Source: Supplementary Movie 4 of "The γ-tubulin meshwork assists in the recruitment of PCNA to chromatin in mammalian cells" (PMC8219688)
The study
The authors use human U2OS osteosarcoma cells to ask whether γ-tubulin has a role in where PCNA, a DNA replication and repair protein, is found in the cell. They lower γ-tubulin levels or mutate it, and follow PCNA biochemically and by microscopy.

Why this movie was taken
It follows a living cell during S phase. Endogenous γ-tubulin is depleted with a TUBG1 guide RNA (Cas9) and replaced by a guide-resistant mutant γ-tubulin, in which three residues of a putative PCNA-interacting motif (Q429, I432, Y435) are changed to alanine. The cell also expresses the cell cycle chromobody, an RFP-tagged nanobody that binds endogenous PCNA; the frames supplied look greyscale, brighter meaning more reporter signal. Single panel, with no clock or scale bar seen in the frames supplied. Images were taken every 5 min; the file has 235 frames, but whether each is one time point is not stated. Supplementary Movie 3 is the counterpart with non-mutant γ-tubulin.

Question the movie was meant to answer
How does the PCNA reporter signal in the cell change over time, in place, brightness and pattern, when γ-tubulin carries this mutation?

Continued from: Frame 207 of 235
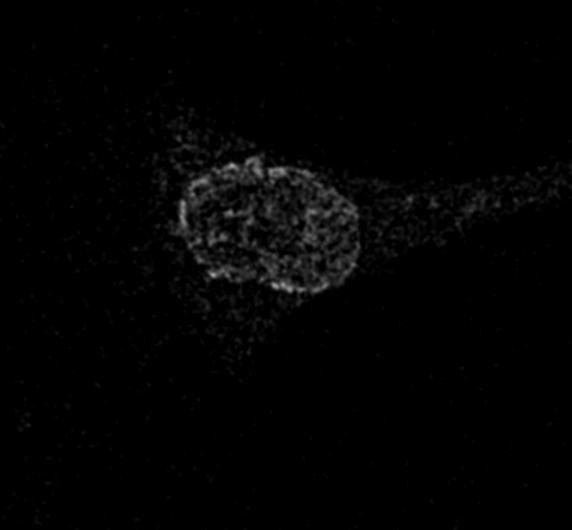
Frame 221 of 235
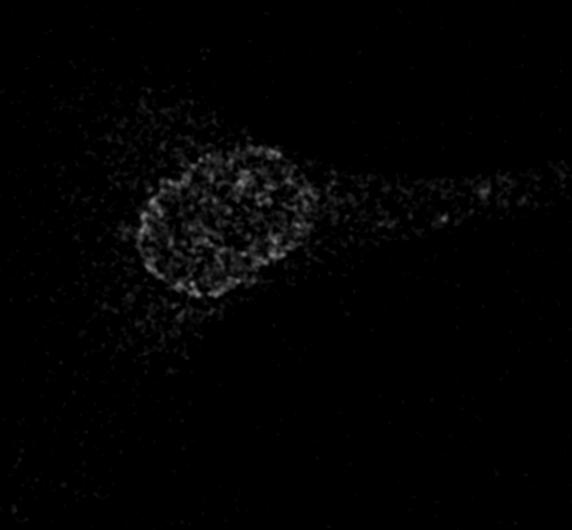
The cell is drawing its body steadily away from the lateral arm, and the nucleus trails a longer tether as it goes. The nucleus also turns continuously by roughly 35 to 40 degrees, passing through alignment with the arm and ending tilted across it, so pull along the arm alone cannot explain the rotation. Cytoplasm beneath the nucleus shifts toward the far side, so the cell is probably redistributing its adhesions and traction there.

PCNA remains nuclear, and its rim still stands at about twice the interior level even as both grow dimmer. The rim breaks from a line into separate bright points, some of which recur over 15 minutes or more, so they are probably real PCNA-rich sites rather than noise. Peripheral forks of a later S phase could look like this, as could PCNA caught at envelope folds. The patch beside the lower notch disperses early and the notch itself is smoothed by about two-thirds through; the opposite bud persists longer.

A modest interior PCNA cluster, nearer the arm, recurs from midway, for roughly 35 minutes, and moves with the nucleus. It could be clustered replication forks or simply compact, PCNA-rich chromatin; alone it does not establish a later S-phase stage.

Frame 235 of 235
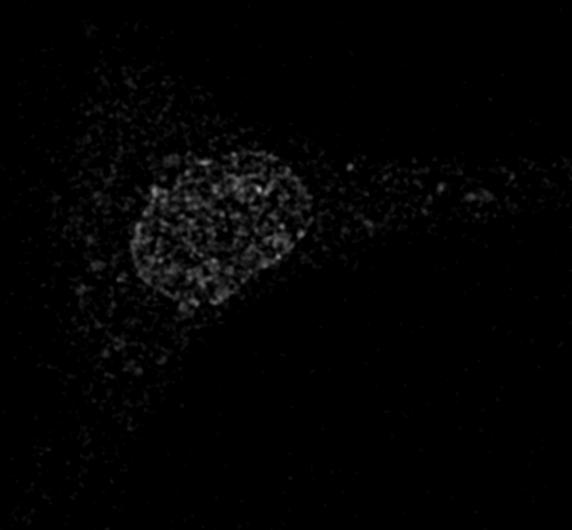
The cell's nucleus almost stops travelling and turning, while cytoplasm spreads above and below it on the side away from the arm. This looks like a broad leading side with the arm as a trailing tail, although that polarity is inferred. Compact bright spots become more numerous in the arm and the cytoplasm beside the nucleus; they could be lysosomes, reporter aggregates or autofluorescence.

PCNA stays nuclear. Its beaded rim is clear for about the first half, then weakens, and the interior looks more evenly granular. Mean nuclear signal hardly changes, so PCNA redistribution or a focus change is likelier than loss. The interior cluster nearer the arm recurs in nearly the same place, so it is probably a real PCNA-rich structure, but one cluster does not make a late-S pattern.

The movie spans about 19.5 hours without large late-S foci or mitosis. The non-mutant cell of Supplementary Movie 3 loses its last large foci and becomes smooth, with clean dark nucleoli, about 16 hours after its foci appear. This cell is still grainy more than 19 hours after. The mutated motif does not prevent PCNA focus formation here, but S phase looks slowed or incomplete, judged from one cell of each kind.

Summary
Cells load PCNA clamps at replication forks, and the RFP nanobody reports where PCNA gathers, although unbound PCNA also contributes. Times assume one frame per 5 min. At the start, this cell shows only faint, spread reporter signal without a nuclear outline. Spots gather in the future nuclear area over the first 10–35 min, from about three to nearly fifty, and by about 2.8 h PCNA fills the nucleus as a dense, fine mesh with dark, probably nucleolar, gaps. Nuclear signal keeps rising until about 4 h, then holds to about 13 h with brief fluctuations and no large foci. From about 12–13 h the interior fades while the rim keeps most of its signal, until the rim is over twice as bright as the interior at 15–18 h and partly beaded. By 19.5 h the rim weakens and the nucleus is dim and granular, still above the cytoplasm.

Throughout, the cell extends and retracts processes, neighbours touch and leave its lower side, and its nucleus turns and deforms, probably under cytoskeletal tension. The nuclear outline enlarges by about 60%. Late on, the cell body moves away from a thinning arm. No mitosis is seen.

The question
With mutant γ-tubulin, PCNA signal goes from faint and diffuse (frame 1) to discrete foci (frames 5–14) and a dense mesh (frames 35–130). It later becomes rim-enriched (frames 155–221) and ends dimmer (frame 235). The non-mutant cell in Supplementary Movie 3 starts alike, but goes on to a beaded rim and perinucleolar patches (frames 130–160), large bright foci (frames 170–200), then a smooth nucleus with clean dark nucleoli (from about frame 205), roughly 16 h after its foci appear. The mutant cell begins focus formation and shows a weak rim stage, but never forms the large late foci or the smooth state within 19 h. Its nuclear signal also peaks at about 7 times the nearby cytoplasm, against about 30 times in the non-mutant cell. This fits slowed or incomplete S phase with weaker PCNA accumulation. A comparable lasting early-like pattern occurs in HeLa cells under mild replication block by hydroxyurea [PMC3447815]. Purely unbound PCNA is unlikely, because part of the fine pattern repeats between frames. One cell of each kind, with unknown expression and display settings, cannot establish the mutation's effect.

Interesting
1. PCNA outlines the nucleus late (frames 155–225), mainly because the interior fades first. The cytoplasm does not fade with the interior at first, so bleaching is not the whole cause. The rim may mark forks in peripheral heterochromatin, or PCNA held near the envelope; PCNA can bind lamin A biochemically [PMC5120601]. I am confident of the rim, unsure of its cause. EdU pulses with lamin staining and z-stacks would separate these.

2. The nucleus rotates with the changing arms, while a small bud recurs on one flank (frames 107–213). Cytoskeletal traction may turn the nucleus and fold its envelope, and altered γ-tubulin could affect this through microtubules. I am confident of the movement, not of any link to the mutation. Labelled lamin, actin and microtubules, with drugs against each filament system, would test it in mutant and non-mutant cells.

3. Compact cytoplasmic spots appear in the arm from about frame 196 and become more numerous by frame 235. Similar granules, with no visible cytoplasm around them, travel past the cell earlier (frames 20–95), probably inside a neighbour that makes little reporter. Lysosomes, reporter aggregates or autofluorescence could explain both. I am confident that the spots increase, unsure what they are. A lysosome marker, PCNA antibody staining and reporter-free controls would test this.

